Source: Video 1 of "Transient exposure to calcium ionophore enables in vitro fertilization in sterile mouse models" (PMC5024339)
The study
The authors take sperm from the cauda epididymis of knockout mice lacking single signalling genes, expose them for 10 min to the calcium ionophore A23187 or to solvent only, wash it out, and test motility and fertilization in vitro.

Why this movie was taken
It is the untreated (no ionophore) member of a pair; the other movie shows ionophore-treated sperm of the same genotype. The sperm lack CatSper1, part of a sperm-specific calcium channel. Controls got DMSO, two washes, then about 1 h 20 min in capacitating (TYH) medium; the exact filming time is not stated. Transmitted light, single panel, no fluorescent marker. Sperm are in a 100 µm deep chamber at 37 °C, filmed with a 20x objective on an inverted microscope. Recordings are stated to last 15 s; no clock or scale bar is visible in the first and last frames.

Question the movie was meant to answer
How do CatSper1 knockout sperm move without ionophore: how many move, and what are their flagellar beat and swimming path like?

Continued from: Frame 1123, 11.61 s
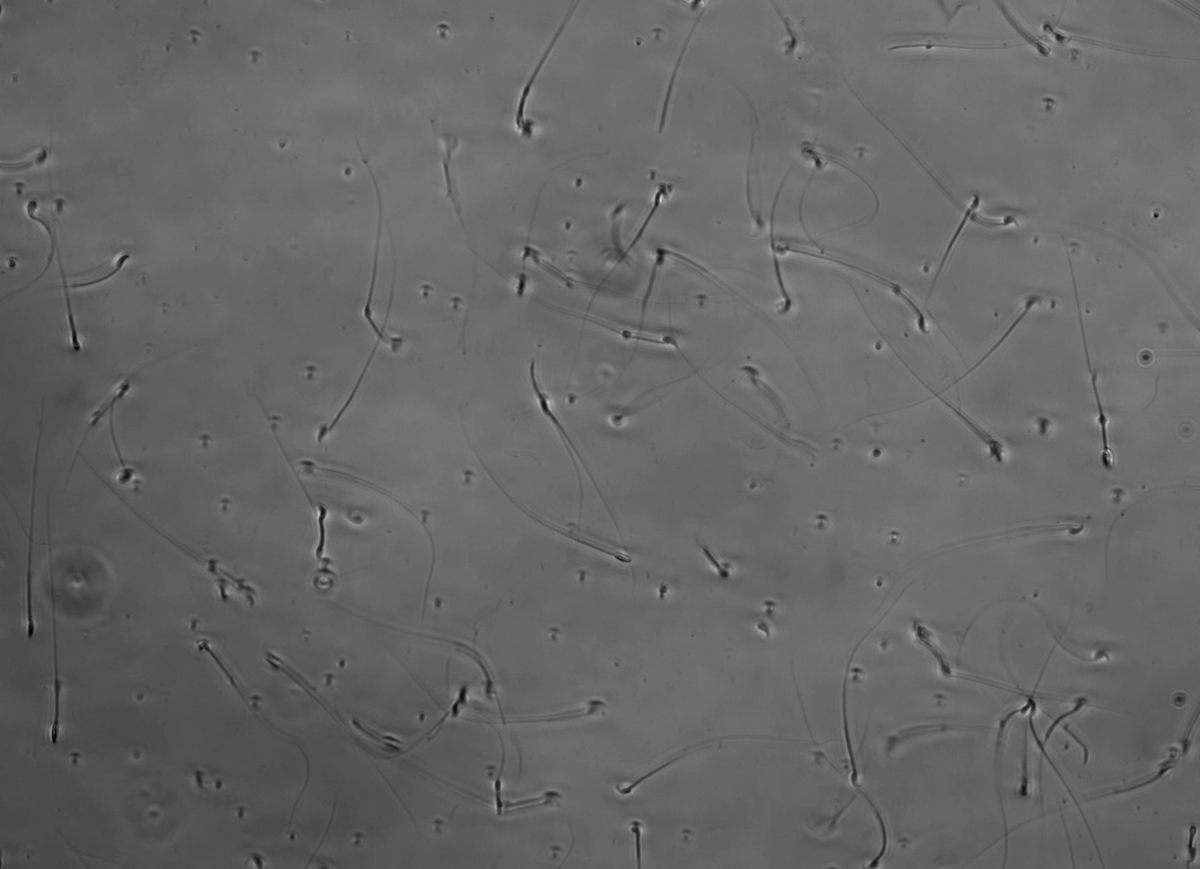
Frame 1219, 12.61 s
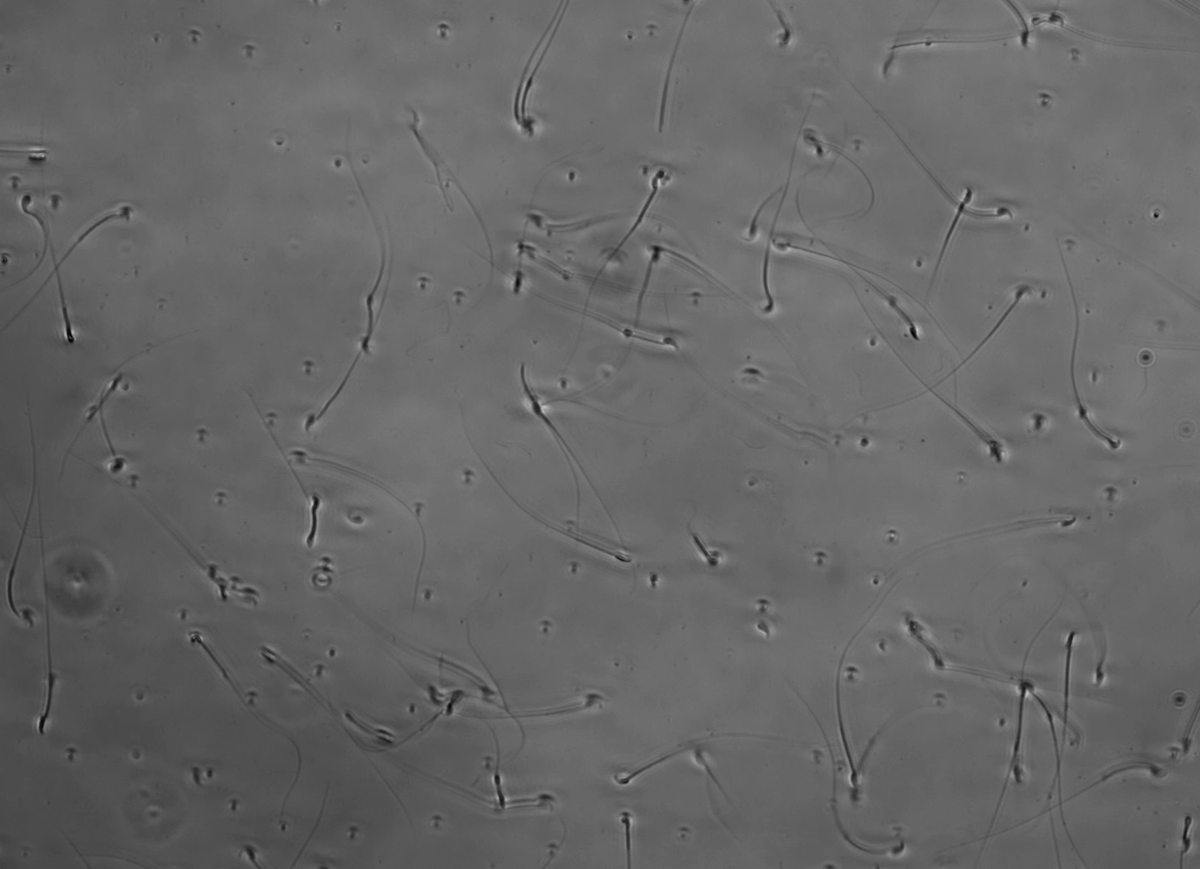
These active CatSper1-null sperm still swim, turn and bend late in the recording. The clearest traveller, the circling cell near the bottom, is on its fourth lap and curves onto an upward heading, covering more than three midpiece lengths in a second, with no sign of slowing since its first lap. Near the centre, one sperm advances about a midpiece length until its head reaches a stationary cell, while another swings through a large angle before swimming the same way. Dynein activity and fuel supply therefore still support steering as well as propulsion.

Two sperm at the left edge, both nearly straight at the start, now bend their midpieces, so a straight shape for a moment does not identify a dead cell. Below the looped tail, the lower cell flips from arch to cup and back within about 0.3 s with little gain, consistent with tethering and alternating bends rather than hyperactivation.

At the upper edge, two midpieces separate again from a shared tip, restoring support for my joined-cell reading. Many other cells remain fixed.

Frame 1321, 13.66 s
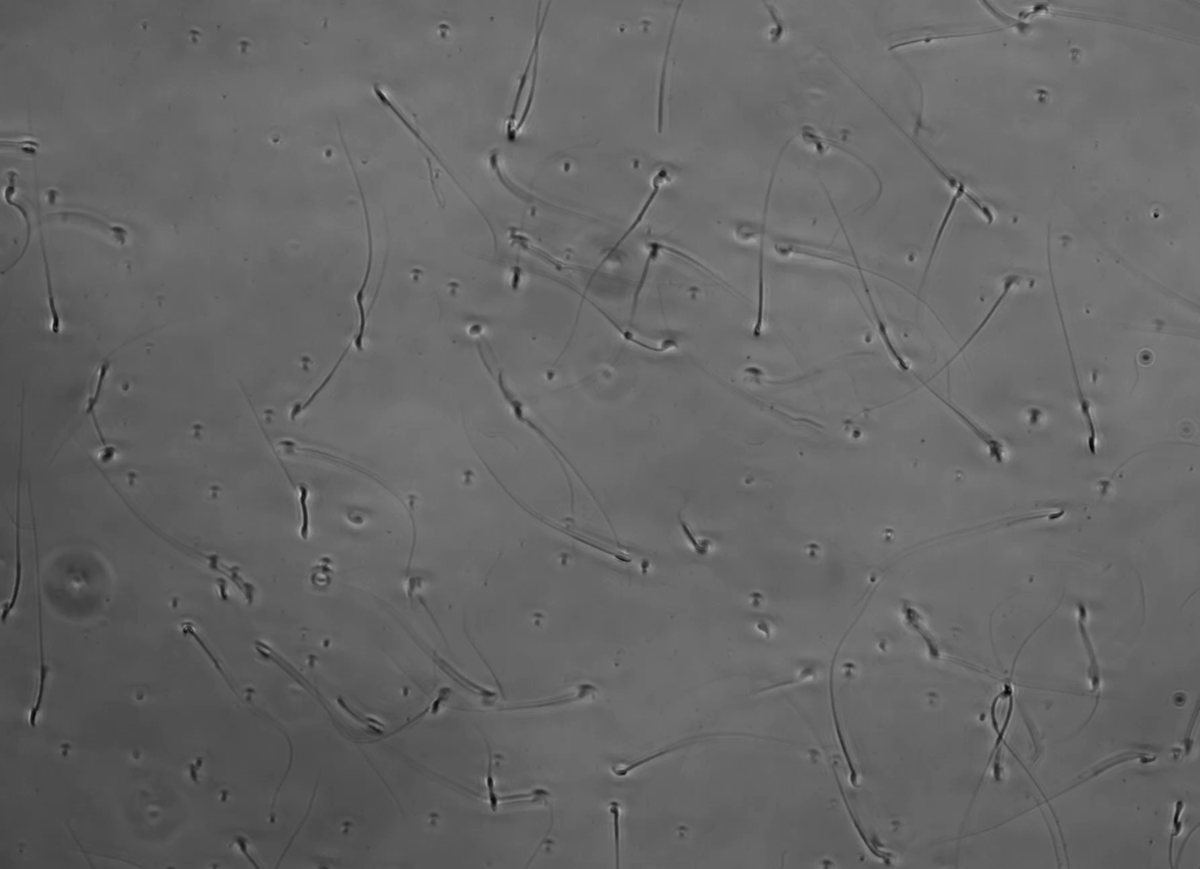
Active CatSper1-null sperm still swim and steer: the circling cell near the bottom turns from an upward to a sideways heading and covers more than three midpiece lengths. In the central group, another turns through almost a right angle while advancing most of a midpiece length. At the upper left, one sharpens as it moves ahead, probably changing depth. A sperm also swims clear of the head-to-head cluster by about a midpiece length; it may have detached, or merely passed above.

Below the looped tail, the upper cell bends to both sides and inches forward by less than half a midpiece length, as it has since arriving, so it is a slow swimmer rather than a held one. The lower one hooks deeply over about half a second, then straightens, its bead shifting less than its head, again consistent with a loose tether. Beside them, a blurred head stays put while its midpiece swings, as head attachment would allow.

Left of centre, the hooking cell bends to its usual side once more. I see no other cell with repeatedly one-sided bends, and many remain fixed.

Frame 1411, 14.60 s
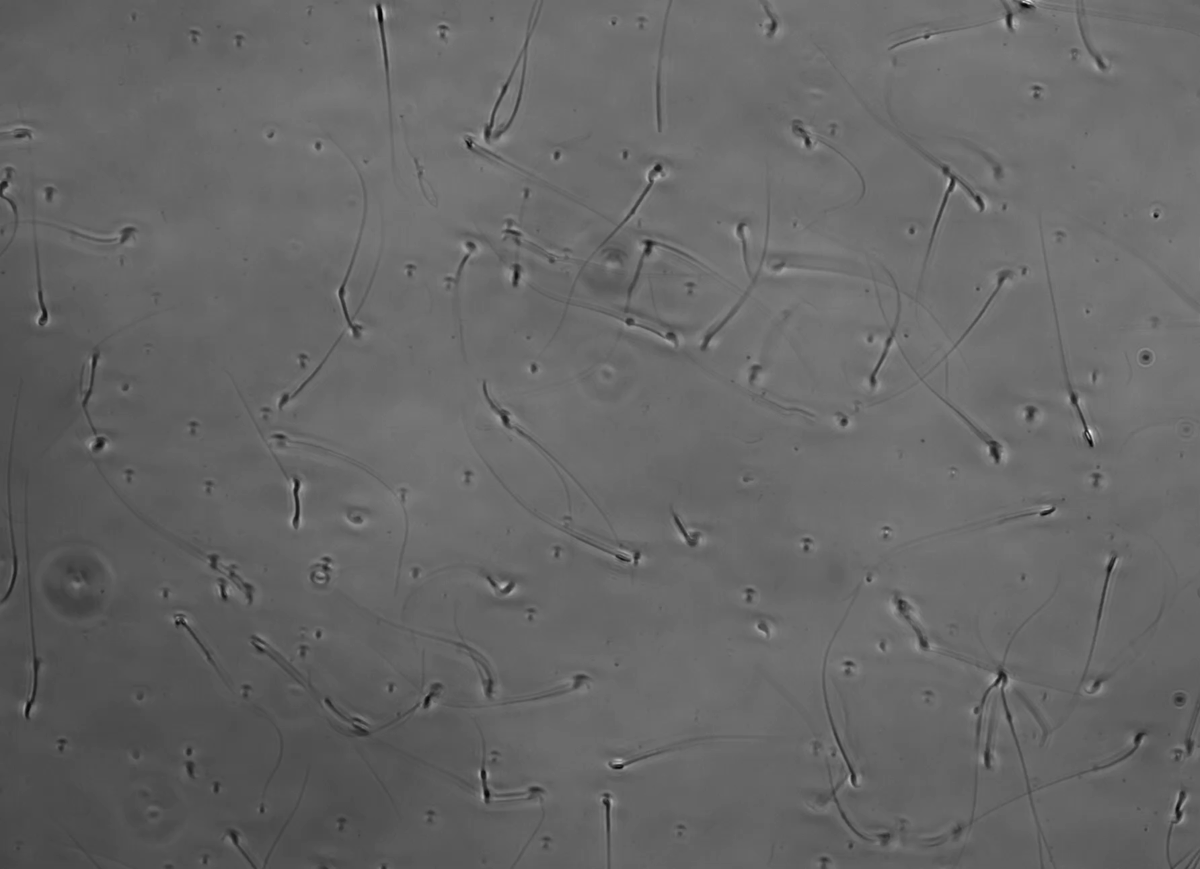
These CatSper1-null sperm still swim and steer near the end of the recording. At the upper left, one turns its heading and advances about a midpiece length. Near the centre, another moves off head-first by a similar distance, while a third, farther down, curves from an upward to a sideways path. The circling cell near the bottom completes its fourth lap, each taking about 3.2 s.

Below the looped tail, the lower cell hooks sharply for at least 0.15 s, straightens, then bends the opposite way; its bead shifts much less than its head, again fitting a loosely held tail. The upper cell also reverses its curve and edges forward by up to a midpiece length. Beside them, the blurred head stays put while its midpiece swings round, as attachment would allow, and in the head-to-head cluster the midpieces cross, then splay.

At baseline, then, this population mixes straight and circling swimmers, turning or probably attached beaters, and many still cells. Dynein-driven bending and steering persist without CatSper Ca2+ entry, presumably through cAMP–PKA signalling. Circling and one cell's earlier run of same-side hooks show that some asymmetry also survives; whether any beat is truly hyperactivated cannot be decided at this image rate.

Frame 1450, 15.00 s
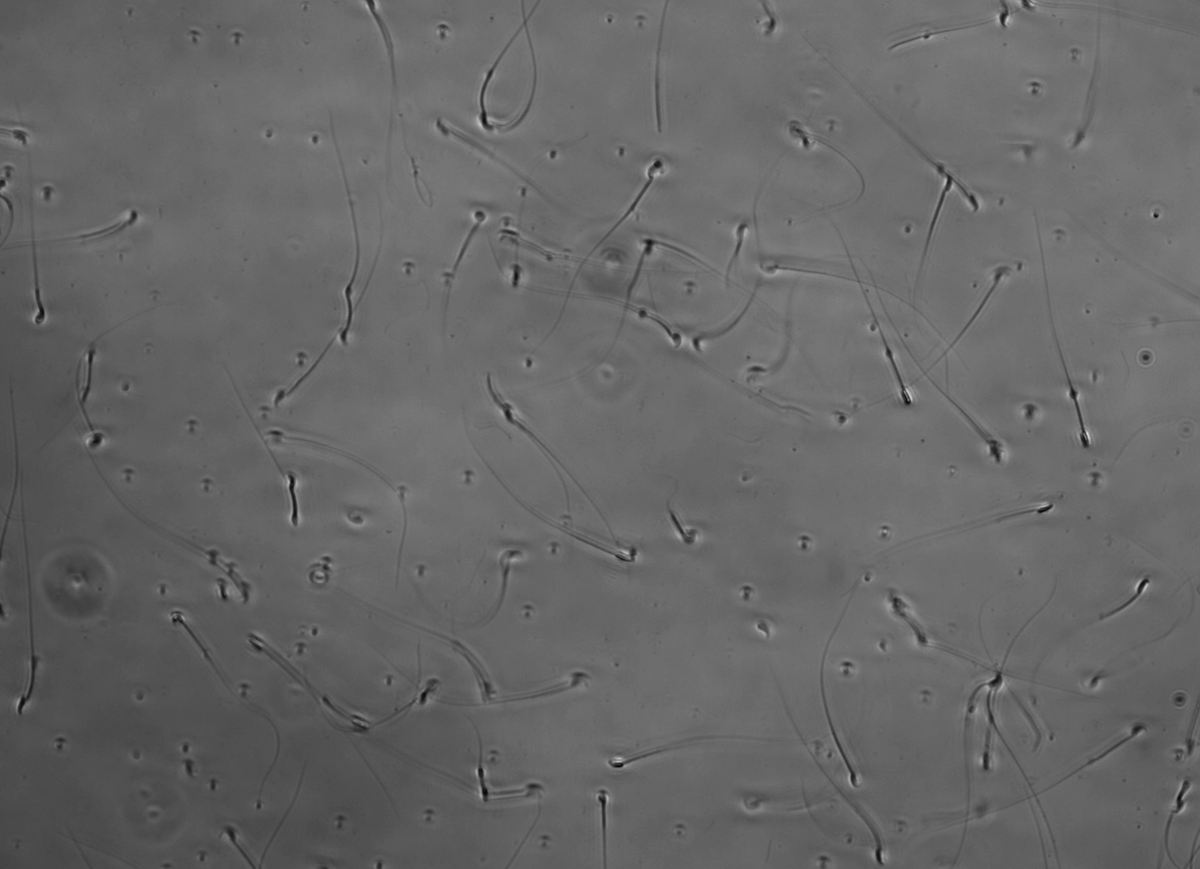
These CatSper1-null sperm end the recording as they began, swimming, turning or beating in place. A sperm at the upper right advances head-first by about a midpiece length and blurs, so it is probably changing depth. Near the upper centre, another hooks, straightens and gains roughly half that distance, a bend converted into travel. Below centre, one swings from sideways to upward, and at the right another folds over onto a new heading.

Below the looped tail, the beaded cell comes out of its hook, bends slightly the other way and ends straight, its head swinging while the bead shifts less, still consistent with a loosely held tail. Its neighbour, the slow swimmer, stays straight for about 0.2 s and then curls into a cup with its head barely shifting. The blurred head between them pivots with little travel as its midpiece changes side. At the upper edge, two midpieces bow apart from their shared tip, favouring joined cells.

Basic axonemal beating and steering thus persist without CatSper Ca2+ entry, in straight paths and in circles. Thrashing hyperactivation is not evident, but the sampling cannot exclude it. Many cells remain still, for reasons the movie cannot resolve.

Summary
Mouse sperm swim when dynein, fuelled by ATP, slides axonemal microtubules first on one side and then the other. In normal capacitated sperm, Ca2+ entering through CatSper shifts this beat to hyperactivation. These CatSper1-null cells lack that entry.

Within the first second some cells were bending and a few already swimming beyond the shared drift, probably supported by bicarbonate–cAMP–PKA signalling. Bicarbonate still speeds the beat of CatSper1-null sperm in other work (PMC2729922). Swimmers continued to the end, turning and apparently changing depth. One cell near the bottom swam in a circle throughout, about 4.6 laps of 3.2 s each, roughly 3.5 midpiece lengths across, at a steady three-plus midpiece lengths per second. Other cells beat with little travel. Below the looped tail, one cell's deep bends reversed within about 0.15–0.3 s while its midpiece bead moved less than its head, so its tail was probably loosely held; a neighbour there was a slow swimmer. A blurred cell nearby seemed attached by its head, which stayed in place for most of the movie.

Many cells kept their shape throughout. One central cell held a cup from about 4 to 10 s and then bent again.

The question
The movie answers this partly. Without ionophore, CatSper1-null sperm are a mixed population. Roughly twenty of several dozen changed shape around 4.22 s, fewer made clear progress, and many stayed rigid; these are estimates, not a motility count. Most active cells bend to both sides (3.42, 4.97, 12.61 s), but one hooked repeatedly to one side (8.5–12.9 s). Paths range from progressive (2.70, 7.52, 15.00 s) to circular (whole movie) to turning in place. Thrashing hyperactivation was not evident, but with only about twelve distinct images a second, beat frequency is unmeasurable and hyperactivation cannot be excluded. From this movie alone, without wild-type sperm or a fertilization readout, neither a rescue nor the mutation's effect can be judged.

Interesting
First, many rigid sperm drift with the debris from 0.00 to 15.00 s, whereas a few stay in place. Drifting cells are not firmly stuck, so adhesion does not explain their stillness; low ATP, inactive dynein or death could. I am fairly sure of the drift, not the cause. Viability dye, single-cell ATP imaging, or adding cAMP analogue or demembranating with ATP would separate these.

Second, several cells have a bead at the midpiece end, and some fold sharply there. This could be a retained cytoplasmic droplet with osmotic swelling, or handling damage. The bead is clear; its identity is uncertain. Staining droplet and annulus (septin) markers and varying osmolality, with littermate controls, would test it.

Third, asymmetric bending seems to survive without CatSper. One cell circles; in wild-type sperm, circling follows from an asymmetric beat without rolling (PMC4354980). Another hooks to the same side eight times from 8.5 to 12.9 s, about every 0.6 s, while drifting with the debris, so a tether is unlikely. Built-in axonemal bias or stored Ca2+ could explain both. I am sure of the circle, less so of the hooks, which aliasing could distort. Filming at 200 frames per second or more, with Ca2+ imaging and chelation, would decide.

